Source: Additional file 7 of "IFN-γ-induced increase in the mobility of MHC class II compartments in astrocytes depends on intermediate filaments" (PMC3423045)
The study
The authors culture astrocytes from the cerebrum of 1-day-old wild-type mice and of mice lacking the intermediate filament proteins GFAP and vimentin, with or without 48 h of interferon-γ. They load late endosomes/lysosomes with fluorescent dextran and track how these vesicles move, before and after adding ATP.

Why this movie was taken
It is the example of GFAP-/-Vim-/- astrocytes, with no interferon-γ mentioned in its caption, upon stimulation with 1 mM ATP, used to raise cytosolic calcium. The bright white spots are vesicles labelled with Alexa Fluor 546-dextran (16 h loading, 3 h wash). Single panel, live confocal imaging, 63x objective, one image every 2 s; vesicles were tracked for 30 s (16 frames in the file). The coloured circles and short lines appear to be overlays from the tracking software marking selected vesicles; the paper does not explain their colours. No clock or scale bar is shown.

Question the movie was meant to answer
How do dextran-labelled vesicles move in astrocytes without these intermediate filaments during ATP stimulation, in distance travelled and in net displacement?

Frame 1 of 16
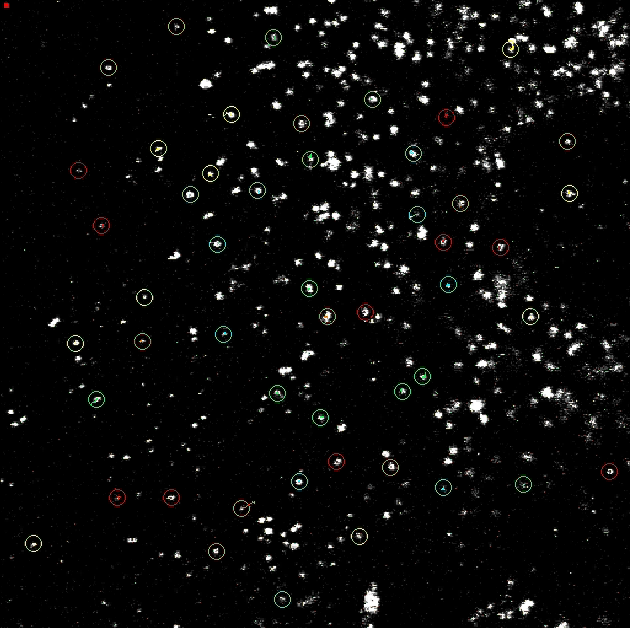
These bright spots are late endosomes and lysosomes of cultured mouse astrocytes lacking GFAP and vimentin. The cells took up Alexa Fluor 546-dextran by endocytosis, and the 3 h wash let most of it pass into these degradative compartments. In astrocytes generally, kinesin and dynein carry such vesicles along microtubules in directed runs, while tethered or crowded vesicles mostly jiggle. Intermediate filaments could guide this traffic by helping to organise microtubules, or hinder it as a mesh, and removing them tests their contribution. Extracellular ATP acts on P2 receptors to raise cytosolic calcium. In earlier work, stimuli that raise calcium slowed endosomes/lysosomes in wild-type astrocytes but not in astrocytes lacking both filament proteins (PMC3709730), so slowing is not a given here; calcium itself is not reported.

At this point the cells hold hundreds of separate puncta, so uptake and delivery do not require these filaments. Vesicles crowd and cluster in some regions and thin out in others, perhaps reflecting perinuclear and peripheral cytoplasm, although neither nuclei nor cell borders are labelled. Blurred puncta probably lie out of focus. One frame cannot show movement, but if the lines already drawn are tracks, most selected vesicles stay near their starting point and only a few travel farther. Path length and net displacement must be judged separately, since a jiggling vesicle accumulates path without getting anywhere.

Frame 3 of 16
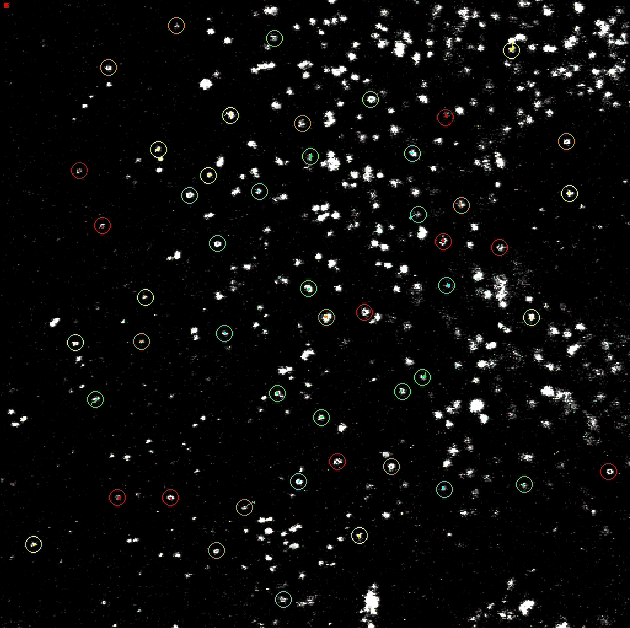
Most late endosomes and lysosomes wobble in place over these 4 s. Marked vesicles shift by less than about one vesicle width, neighbours step in different directions, and the large clusters hold position, so neither whole-cell movement nor stage drift explains the steps. This fits vesicles confined by tethers or crowded cytoplasm, or pausing between motor-driven runs. Removing GFAP and vimentin therefore does not set them all free, although other barriers such as actin and neighbouring organelles remain.

One vesicle in the lower part of the field behaves differently: it barely moves in the first 2 s, then steps along the line drawn ahead of it. Such a pause followed by a step is compatible with microtubule transport, but one step cannot prove it. Its advance supports reading the lines as tracks that include future positions, so they should not be taken as distance already covered. Any slowing by ATP cannot be judged without the pre-ATP recording.

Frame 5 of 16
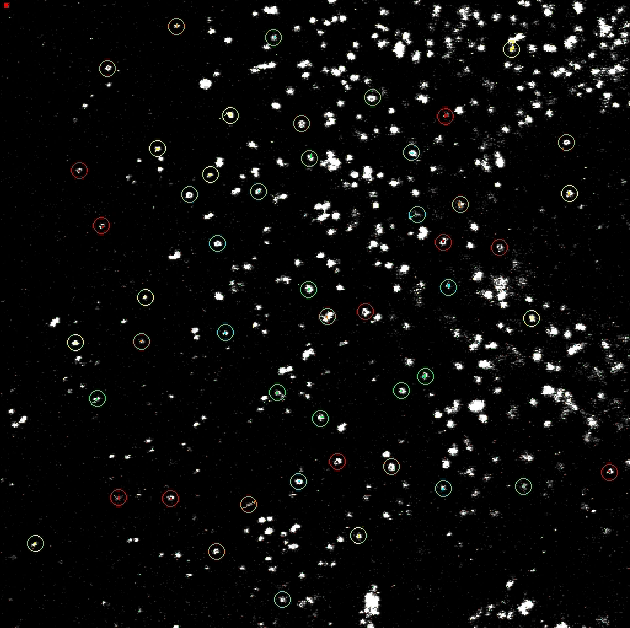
Late endosomes and lysosomes remain mostly confined, but a few make short advances at different moments. The lower-field vesicle barely moves for 2 s, then steps about half a vesicle width farther along its drawn path. Repeated stepping in one direction strengthens the case for intermittent motor transport along a microtubule, with pauses that could reflect motor detachment, opposing motors or an obstacle. Occasional loosening of a tether could give similar steps, and neither microtubules nor motors are labelled.

Most other marked vesicles shift by only a small fraction of their width in differing directions, while large clusters stay put. One central vesicle barely moves despite its long drawn track, so a pausing vesicle can still be mobile over 30 s. Individual motility therefore varies without GFAP and vimentin during ATP exposure. The steps occur at different times, giving no sign of a shared stop or start.

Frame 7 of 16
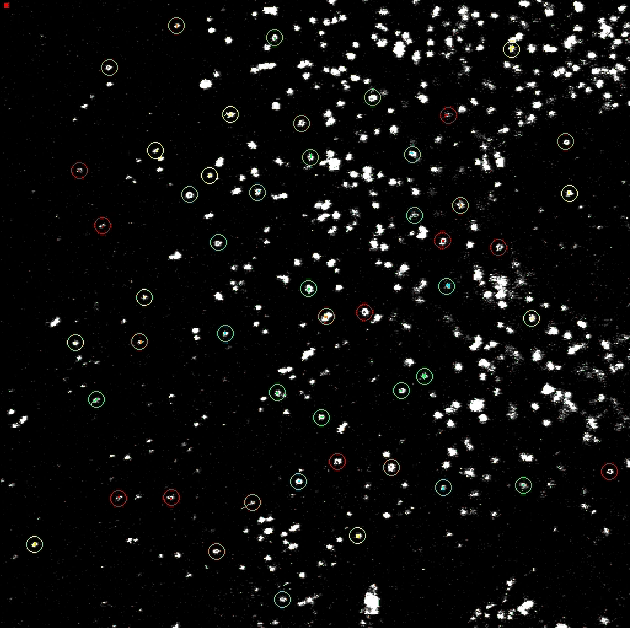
The central late endosome/lysosome that had been pausing now begins to travel, advancing over both 2 s intervals by a total of about half a vesicle width along the path drawn ahead of it. Its start while neighbours stay put suggests a local release or engagement, probably a motor gaining traction on a microtubule or a tether loosening, rather than a cell-wide switch.

The lower-field vesicle does the reverse: it takes most of its step in the first 2 s, then slows, and its drawn path now lies mainly behind it. It may be near the end of its run, though its remaining frames must show whether it stops or turns back. An upper vesicle also steps once and then holds still.

Most marked vesicles still only jitter, and the clusters hold position. Without GFAP and vimentin, these vesicles can therefore move during ATP exposure, but in short, unsynchronised bouts that point in different directions.

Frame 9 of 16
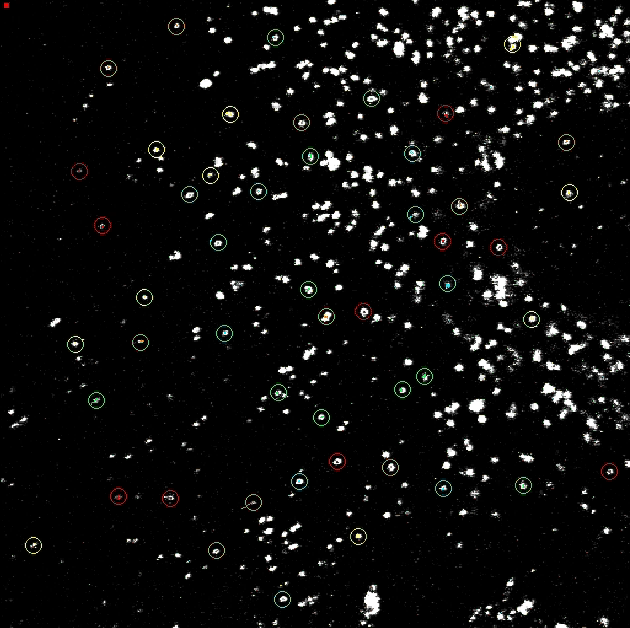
Motility passes from one late endosome/lysosome to another: as one run winds down, different vesicles advance. Two small unmarked vesicles, at the edges of the dense upper regions, each cover about one vesicle width over these 4 s, moving in directions that differ, while bright neighbours hold position. A marked upper vesicle makes most of its smaller sideways step first and then slows. This staggered behaviour fits local changes, probably in motor engagement or tethering, better than one cell-wide signal acting on all vesicles at once.

In the crowded group at the upper edge, a marker jumps by about half a width in the last 2 s, but the dim vesicle beneath it stays put against a brighter neighbour, so this is probably a tracking error rather than transport. The lower-field vesicle has almost stalled. It creeps slightly farther from its starting side without turning back, so it keeps the net displacement it gained. Central vesicles make only small shifts, and most other marked vesicles still jitter by a fraction of their width, adding path length with little net progress. Calcium is unlabelled, so these pauses cannot be assigned to ATP.

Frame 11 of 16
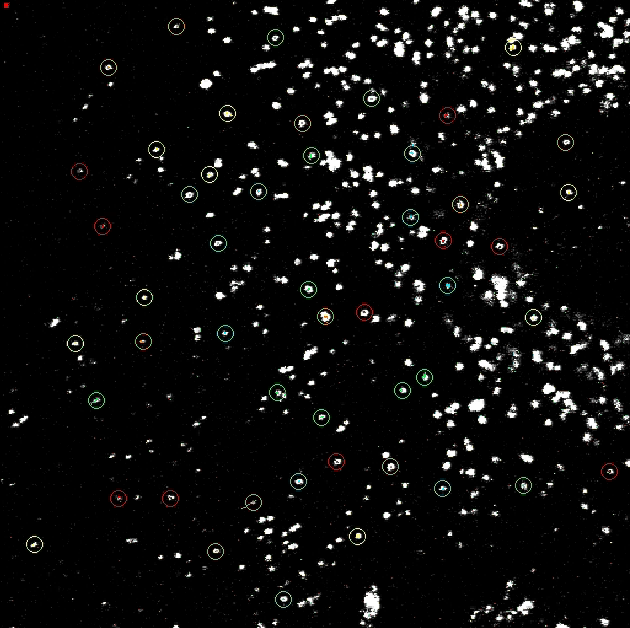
Late endosomes and lysosomes are still stopping and starting independently, with the clearest marked move made by one central vesicle. It stays put for the first 2 s, then steps about half to two-thirds of its width, leaving its drawn track mostly behind it. This resembles a brief motor-driven run along a microtubule, although sudden release from a tether could also produce one such step.

In the crowded upper group, the marker drops back by about half a width in the first 2 s and then halts, while the vesicle under it hardly moves. Its outward jump and return therefore probably reflect confusion with the brighter neighbour, not opposing motors. The lower-field vesicle remains stalled without turning back, so it keeps its net displacement while adding almost no path.

Most other marked vesicles shift by only a fraction of their width, in differing directions, and the clusters hold position. Without GFAP and vimentin, motility in ATP thus still appears intermittent, with confinement the commoner state. Whether ATP shortened these runs or lengthened the pauses cannot be determined here.

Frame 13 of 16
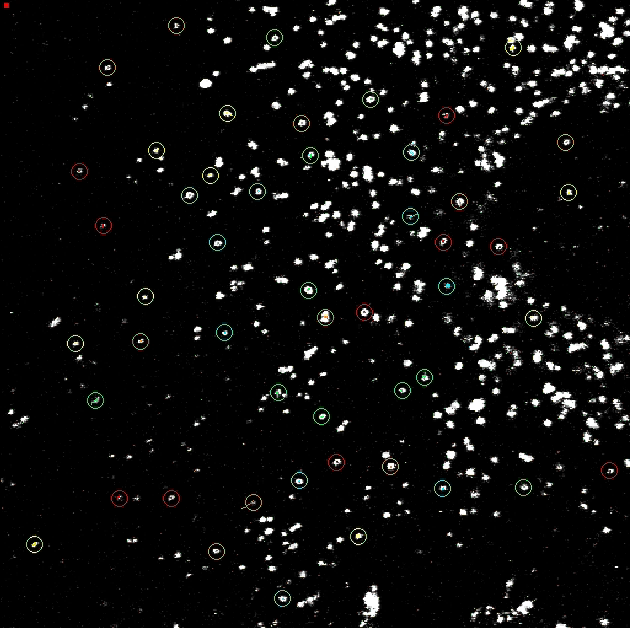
Two neighbouring late endosomes/lysosomes now set off together in the dense region near the large central cluster. Both are unmarked and bright. For the first 2 s they stay put, then the leading one advances by more than half its width and the trailing one by about a full width, closing the gap between them in roughly the same direction, while the large bodies beside them hold still. A shared microtubule would explain this joint start well, although a physical link or a local pull on both could do the same, and neither tracks nor motors are labelled.

Most marked vesicles are confined. Two on opposite sides of the field hardly move for the first 2 s, then each steps by about a third to half its width, in different directions. Two others, near the large central cluster and below it, shift by about a quarter of their width or slightly more and return almost to their starting points. This probably reflects elastic tethering or opposing motors, although localisation error could account for part of such small steps. If real, these excursions add path length but almost no net displacement.

The lower-field and central travellers stay near where they stopped. So without GFAP and vimentin, short runs can leave a lasting displacement while jitter cancels out.

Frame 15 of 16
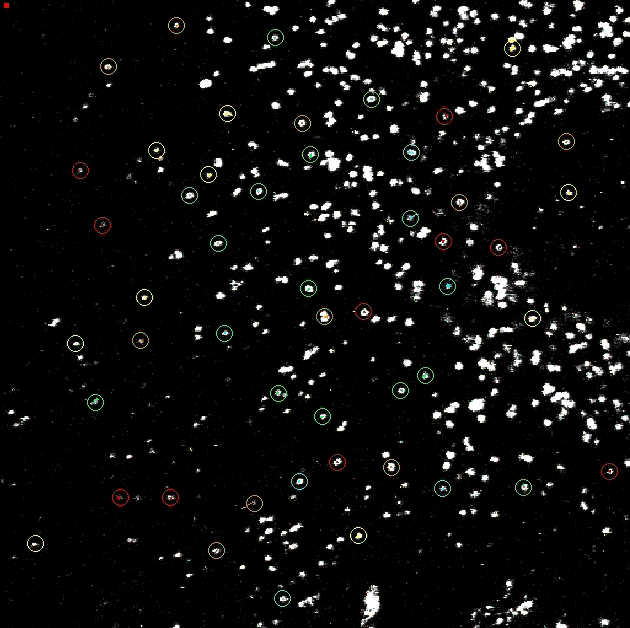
The unmarked pair of late endosomes/lysosomes keeps running: its leader covers nearly one vesicle width over these 4 s in the same direction as before, with the second vesicle close behind or touching it. A run sustained over several frames favours motor transport, probably along one microtubule, over the single release of a tether. Its large neighbours stay in place, so the surrounding cytoplasm is not carried along.

The marked vesicles stay mostly confined, their largest shifts only about a third of a vesicle width. Two neighbours below the centre make this local: one steps in the first 2 s and then holds, while the other moves in a different direction. Such small steps fit separate tethers or brief motor engagement, but could also be partly localisation error. The central traveller slips sideways off the line of its earlier run, then holds. It may have detached from its microtubule and be loosely held nearby, though the track itself is unlabelled. The lower-field vesicle only jitters near its end point.

After 28 s, most marked vesicles have gained path length but little net displacement, while the few that ran keep theirs. How much of this reflects filament loss or ATP needs the wild-type and pre-ATP recordings.

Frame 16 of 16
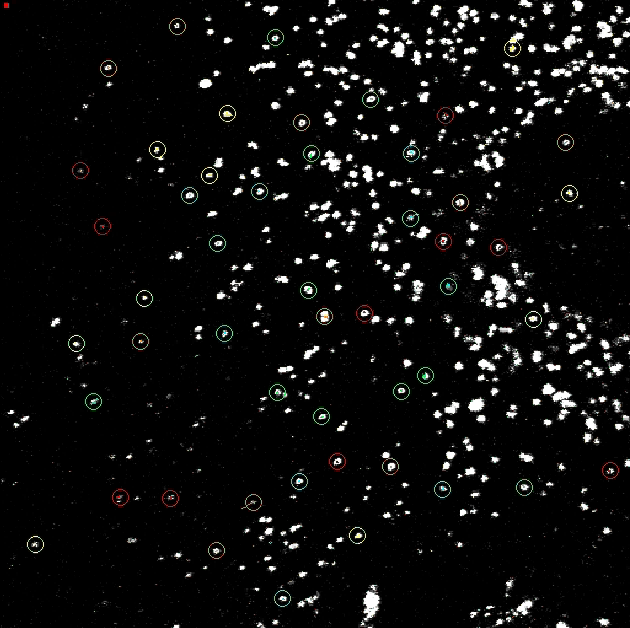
The unmarked pair of late endosomes/lysosomes is still running as the recording ends, its leader advancing by more than half a vesicle width in the last 2 s. The two have moved in tandem by about two vesicle widths over the last 8 s, the longest recent run in the dense region, and they separate again slightly here. This is the strongest sign so far of sustained, probably microtubule-based transport, though the microtubules are unlabelled.

The marked vesicles remain mostly confined. Their largest shifts are only about a third of a vesicle width and share no direction, which argues against flowing cytoplasm; localisation error could contribute. The central traveller holds, and the lower-field vesicle shifts back only slightly, well short of undoing its run.

Over 30 s, a few vesicles thus gain lasting net displacement through bouts that start at different times, while most mainly add path length. Astrocytes lacking GFAP and vimentin therefore retain some probably motor-driven transport during ATP exposure. Whether ATP slowed it, or filament loss altered that response, requires the pre-ATP and wild-type tracks.

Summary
Late endosomes and lysosomes, labelled by endocytosed dextran, usually travel by motors pulling them along microtubules, interrupted by tethering and crowding. In these GFAP-/-Vim-/- astrocytes under ATP, most of the roughly 50 marked vesicles stayed confined, jittering by a fraction of their width from 0 to 30 s. Large clusters held position.

A few moved farther, at different times. The lower-field vesicle advanced about two vesicle widths between 0 and 16 s, then stalled and kept its gain to 30 s. A central vesicle paused, moved mainly between 18 and 26 s, and ended about one width away. A third marked vesicle crept nearly one width. Unmarked vesicles also ran: one small vesicle in the upper dense region covered about three widths over the recording, and a bright pair near the large central cluster moved together by about two widths from 22 to 30 s. The upper-group marker's jump at 16 s was probably a tracking error, because the vesicle beneath it hardly moved.

Varied timing and direction fit local motor engagement or release from tethers better than flow or whole-cell movement, though motors, microtubules and calcium are unlabelled.

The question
The movie answers this partly. Without GFAP and vimentin, and during ATP stimulation, most marked vesicles accumulate path length by jittering but gain little net displacement: their median path is about two vesicle widths and their median net displacement about a third of a width, with all but two ending within about one width of their start (frames 1 and 16). A minority progress: the lower-field vesicle (frames 1, 5 and 9), the central one (frames 10, 11 and 14) and the unmarked pair (frames 12 to 16).

Distances in micrometres are unavailable without a scale bar, and localisation error inflates path length. The companion example without ATP in the same genotype, and the wild-type example with ATP, also show mostly confined marked vesicles with a few travellers, but one field each cannot settle the effect of ATP or of the filaments. In earlier work, calcium-raising stimuli slowed endosomes/lysosomes in wild-type astrocytes but not in astrocytes lacking both filament proteins (PMC3709730).

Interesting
1. Two adjacent unmarked vesicles start within the same 2 s and run in tandem from 22 to 30 s, while large bodies beside them stay put. They may share a microtubule or be physically linked. Both are bright, so travel is not limited to small, dim vesicles, although the two farthest marked travellers are dim. Confidence is high for the joint run and low for its cause. Test: faster imaging with labelled microtubules, with and without nocodazole.

2. In the crowded upper group, a marker jumps half a width and returns while its vesicle stays next to a brighter neighbour. Tracking errors of this kind would add path length without net displacement, and so exaggerate jitter in crowded regions. Confidence is moderate. Test: retrack crowded vesicles by hand or with sparser labelling.

3. Vesicles in the dense region become brighter and better resolved through the recording, raising that half of the field's mean signal by about half, while some in the sparse region fade. The companion examples I compared, including wild-type cells under ATP, show little or no such rise. Cell height may be changing, perhaps after ATP, but focus drift is equally plausible. Confidence is high for the change and low for its cause. Test: z-stacks with a cytosolic dye, fixed beads and a vehicle control.

